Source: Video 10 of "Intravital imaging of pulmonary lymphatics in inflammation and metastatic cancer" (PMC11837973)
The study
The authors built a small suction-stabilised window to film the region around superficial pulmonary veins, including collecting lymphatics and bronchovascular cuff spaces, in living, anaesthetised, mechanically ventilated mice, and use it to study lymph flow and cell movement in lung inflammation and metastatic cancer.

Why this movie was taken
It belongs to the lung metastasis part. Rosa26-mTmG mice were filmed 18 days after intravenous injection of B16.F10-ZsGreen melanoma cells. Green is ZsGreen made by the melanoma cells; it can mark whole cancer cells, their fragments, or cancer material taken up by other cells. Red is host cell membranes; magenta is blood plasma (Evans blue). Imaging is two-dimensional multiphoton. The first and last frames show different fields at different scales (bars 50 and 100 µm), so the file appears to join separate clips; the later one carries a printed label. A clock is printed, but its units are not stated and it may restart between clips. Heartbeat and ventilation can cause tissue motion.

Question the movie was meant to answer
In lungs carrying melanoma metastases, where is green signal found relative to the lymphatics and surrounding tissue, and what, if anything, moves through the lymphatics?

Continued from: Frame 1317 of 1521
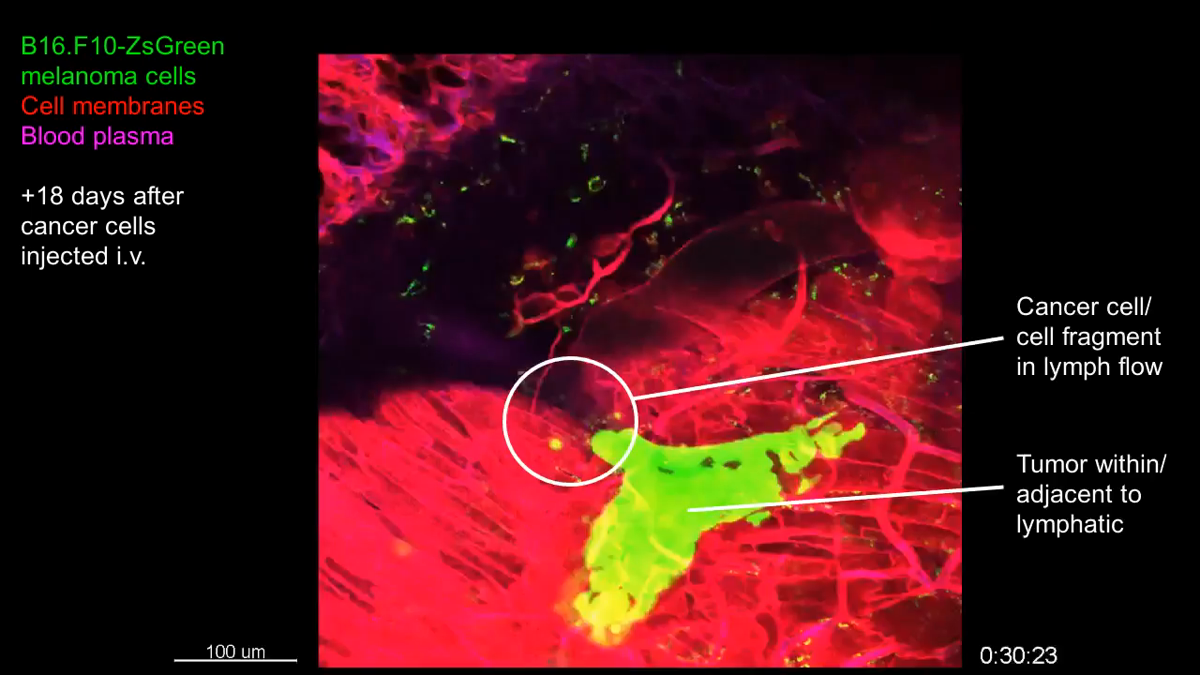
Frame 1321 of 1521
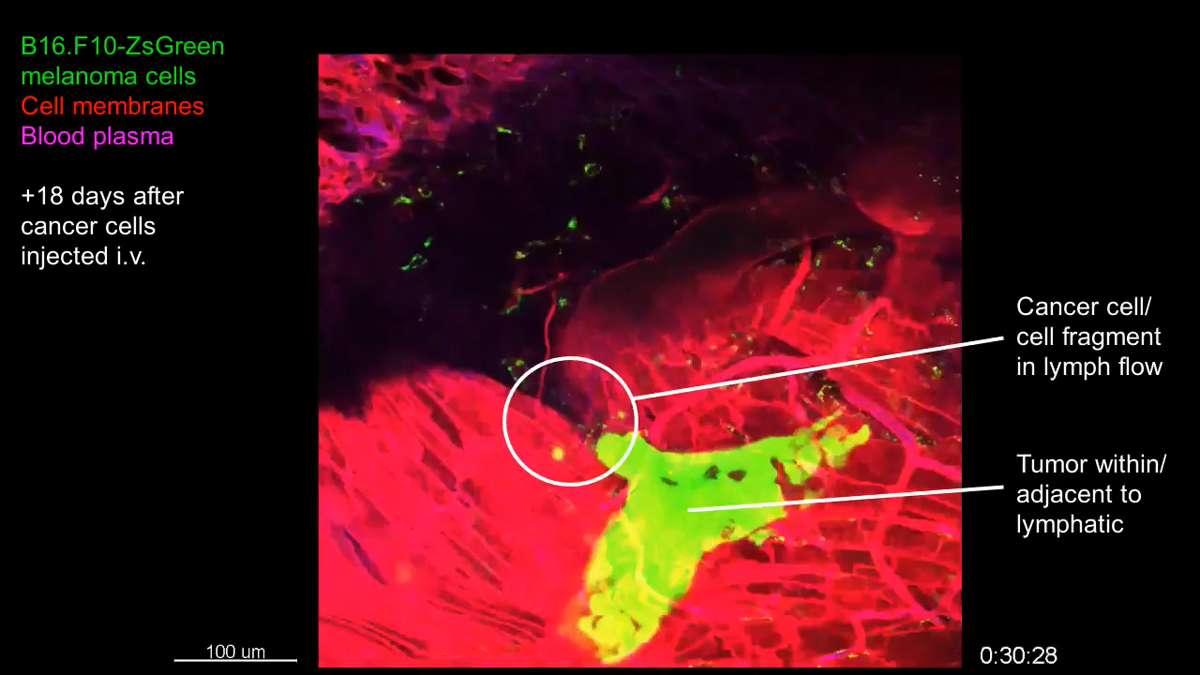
The tumour stays anchored while breathing or the heartbeat probably carries its surroundings through the optical plane. Its branching outline and internal gaps persist, and the whole mass shifts only about 5–15 µm with the adjoining banded wall, so neither growth nor shedding is visible. A branching vessel network in the dark tissue largely disappears as a longer curved vessel comes into view above the tumour; so abrupt an exchange fits a new depth, not vessel loss or growth. Plasma label in nearby branches shows that blood vessels run close to the tumour, though not that they feed it.

The round ZsGreen-positive body, about 10 µm across, keeps nearly the same distance from the tumour tip, shifting only about 5 µm against it. The authors' circle marks this region as lymph flow, and a cell in slow or briefly still lymph would look much like one lodged in the wall. Two views a few clock seconds apart cannot separate these.

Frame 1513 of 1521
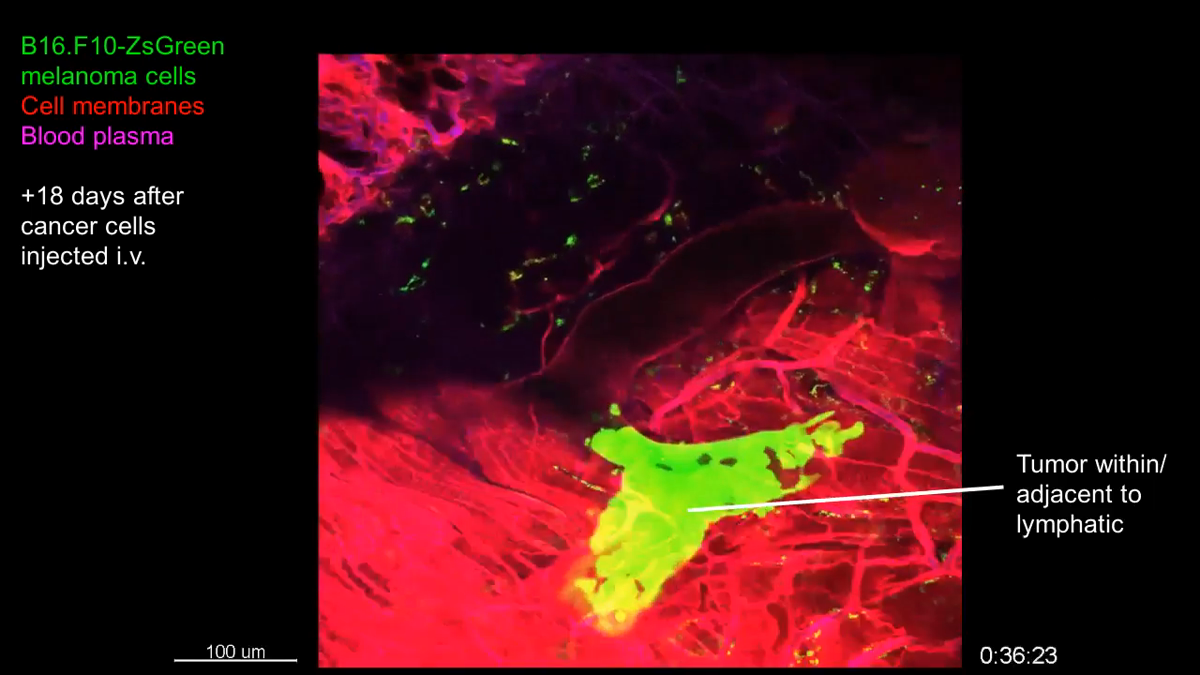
The lymph beside the tumour is moving a cell or large fragment. The round ZsGreen-positive body, about 11 µm across, first rocks within about 20–50 µm of the tumour tip, sometimes lying in the dark gap beside it. Twice before about 32:02 on the clock it is drawn out into a streak 20–25 µm long while the tumour and its knob stay sharp, so it is moving in its own right during the scan. It then shifts across the gap and away, and similar streaks recur, one about 50 µm long near 33:48. This fits the authors' label of a cancer cell or fragment in lymph flow. Views are too far apart to say whether it is one body or several, or which way the flow runs.

The lymphatic itself is clearly in view, about 50–80 µm wide, with a thin membrane-labelled lining and a lumen lacking plasma signal. It runs down to the tumour's tip, which supports melanoma in or against a lymphatic, though no lining can be followed around the mass. The tumour keeps its outline. A small knob beside its tip roughly doubles in area near 33:36 and stays enlarged, as if a passing body had lodged there; release is not seen. The cuff vessels fade and return with cyclic tissue motion, and the cuff's small ZsGreen clusters keep their arrangement.

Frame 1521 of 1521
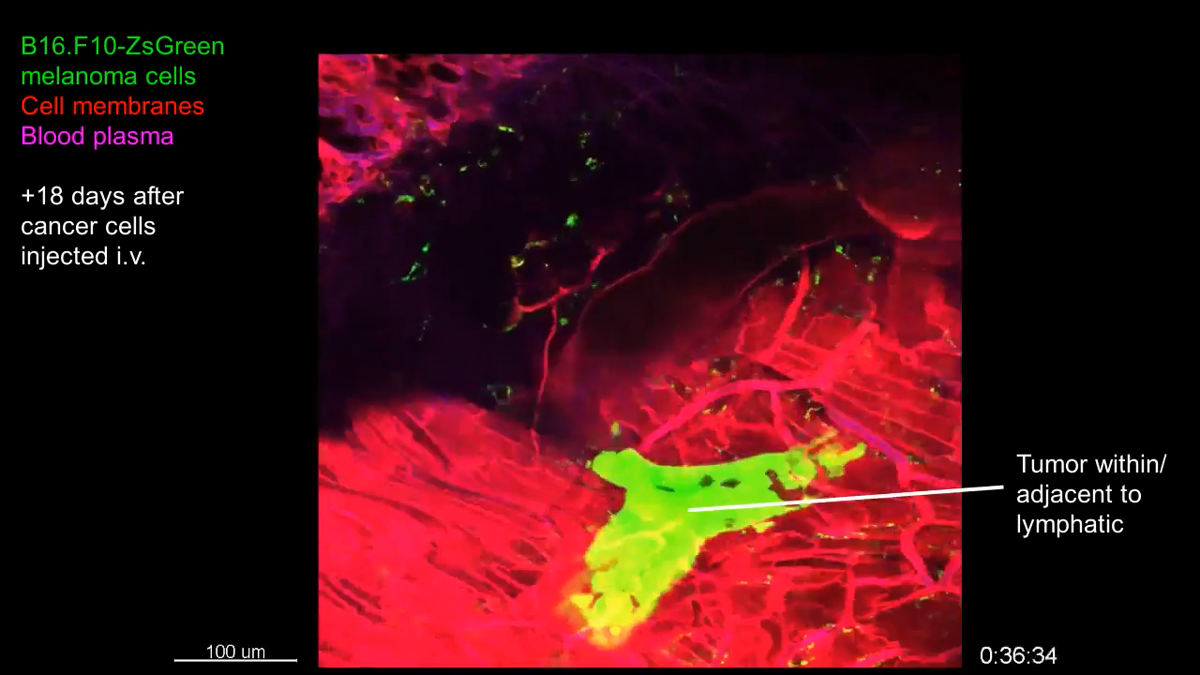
The tumour stays anchored to the vein wall as its lymphatic neighbour is cut in a new section, and no shedding is visible before the movie ends. The melanoma mass, its knob and the nearby plasma-filled vessels all move roughly 15–20 µm in the same direction, while the ZsGreen deposits and small vessels in the cuff shift much less. This again fits ventilation or heartbeat sliding the vein past loose cuff tissue. The knob keeps its spacing from the tip but fades, as a cell or protrusion tilting out of plane would. The lymphatic looks wider near the tumour as its wall-side lining blurs, so true widening cannot be claimed. No moving body is seen in the channel now.

At the tumour's far arm, membrane-labelled bands cross its finger-like ends, suggesting that melanoma interleaves with vein muscle there. Across the three fields, most tumour material is lodged in tissue. Mobile bodies are seen in all three lymphatics, as sparse, intermittent traffic. Their net direction is clear in the first two and unreadable beside this tumour, and their source remains unknown.

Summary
Lymphatics beside pulmonary veins drain fluid and cells from the lung, with valves normally limiting backflow. Here, 18 days after melanoma injection, they pass tumour-laden tissue and carry sparse, intermittent cells and fragments. The movie joins three fields, so differences between them are not a time course. In the first (frame 1 to about 331; clock 0:00 to 0:59), ZsGreen clusters stay lodged between vein and lymphatic while bodies advance stepwise toward a valve whose leaflets open and close. One ZsGreen-positive body rocks in the valve for about ten clock seconds and then passes it. In the second (about frames 333–1317, no clock), a leukocyte with tumour material (about 300 µm), a bright cell or fragment (about 360 µm in all), a slow tiny speck (frames 721–928) and a pair that passes the valve region (frames 1159–1261) all travel the same way, slipping back and advancing. Cuff and muscle deposits stay put as the vein shifts cyclically, probably with ventilation or heartbeat. In the third (frames 1318–1521; clock 0:30:23 to 0:36:34), a solid melanoma mass abuts a lymphatic and stays anchored. A cell or fragment moves in the lymph beside it, and a knob at its tip enlarges near frame 1423, without visible shedding.

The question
The movie answers most of this. Location is clear: most ZsGreen lies outside the lymphatic lumen, in the tissue between vein and lymphatic (frame 1), the cuff and a muscle cleft (frames 337, 913), and a solid tumour in or against a lymphatic (frames 1318, 1521). Transport is shown by bodies that can be followed: toward and through the valve in the first field (frames 1–304), and away from the probable valve in the second (frames 379–553, 721–928, 1159–1261). In the third, motion is shown by streaking against sharp tissue (frames 1357, 1369, 1429), but its direction is not. The travellers include host cells with ZsGreen inside a membrane rim, host cells without obvious ZsGreen, and brighter bodies that may be melanoma cells or fragments; ZsGreen alone cannot separate the last two. Tumour invasion of the lumen, shedding and arrival at lymph nodes are not shown. Speed can be read only in the first field, at roughly 20 µm/s if the clock is in seconds.

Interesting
1. ZsGreen sits in a narrow cleft within the banded vein wall (frames 337, 913), and muscle-like bands cross the tumour's far arm (frame 1521). Melanoma may use gaps between cardiac muscle bundles as a niche or route. Confidence is moderate for the location, low for a route. Cardiac troponin and melanoma-marker staining in cleared, three-dimensional tissue would test it.

2. Lymph-borne bodies step forward and slip back, and the first field's valve opens and closes about every 3.7 clock seconds as sampled. In Video 1 of this study, a similar valve stops in the open position while the ventilator is off, yet the authors label flow in an inflamed lung as not dependent on ventilation. Ventilation may therefore time the valve and the stepping, while another force can still move lymph. Confidence is high that ventilation drives the valve in Video 1, moderate here. Fast imaging gated to airway pressure and ECG, with ventilation pauses in tumour-bearing mice, would test it.

3. Small, clustered or ring-like ZsGreen deposits line the cuff (frames 1, 1318), suggesting resident macrophages store tumour debris and might supply the sparse traffic. Confidence is moderate for storage, low for supply. Macrophage reporters, nuclear-labelled melanoma and macrophage depletion, with lymph sampling, could distinguish storage, supply and intact tumour cells.

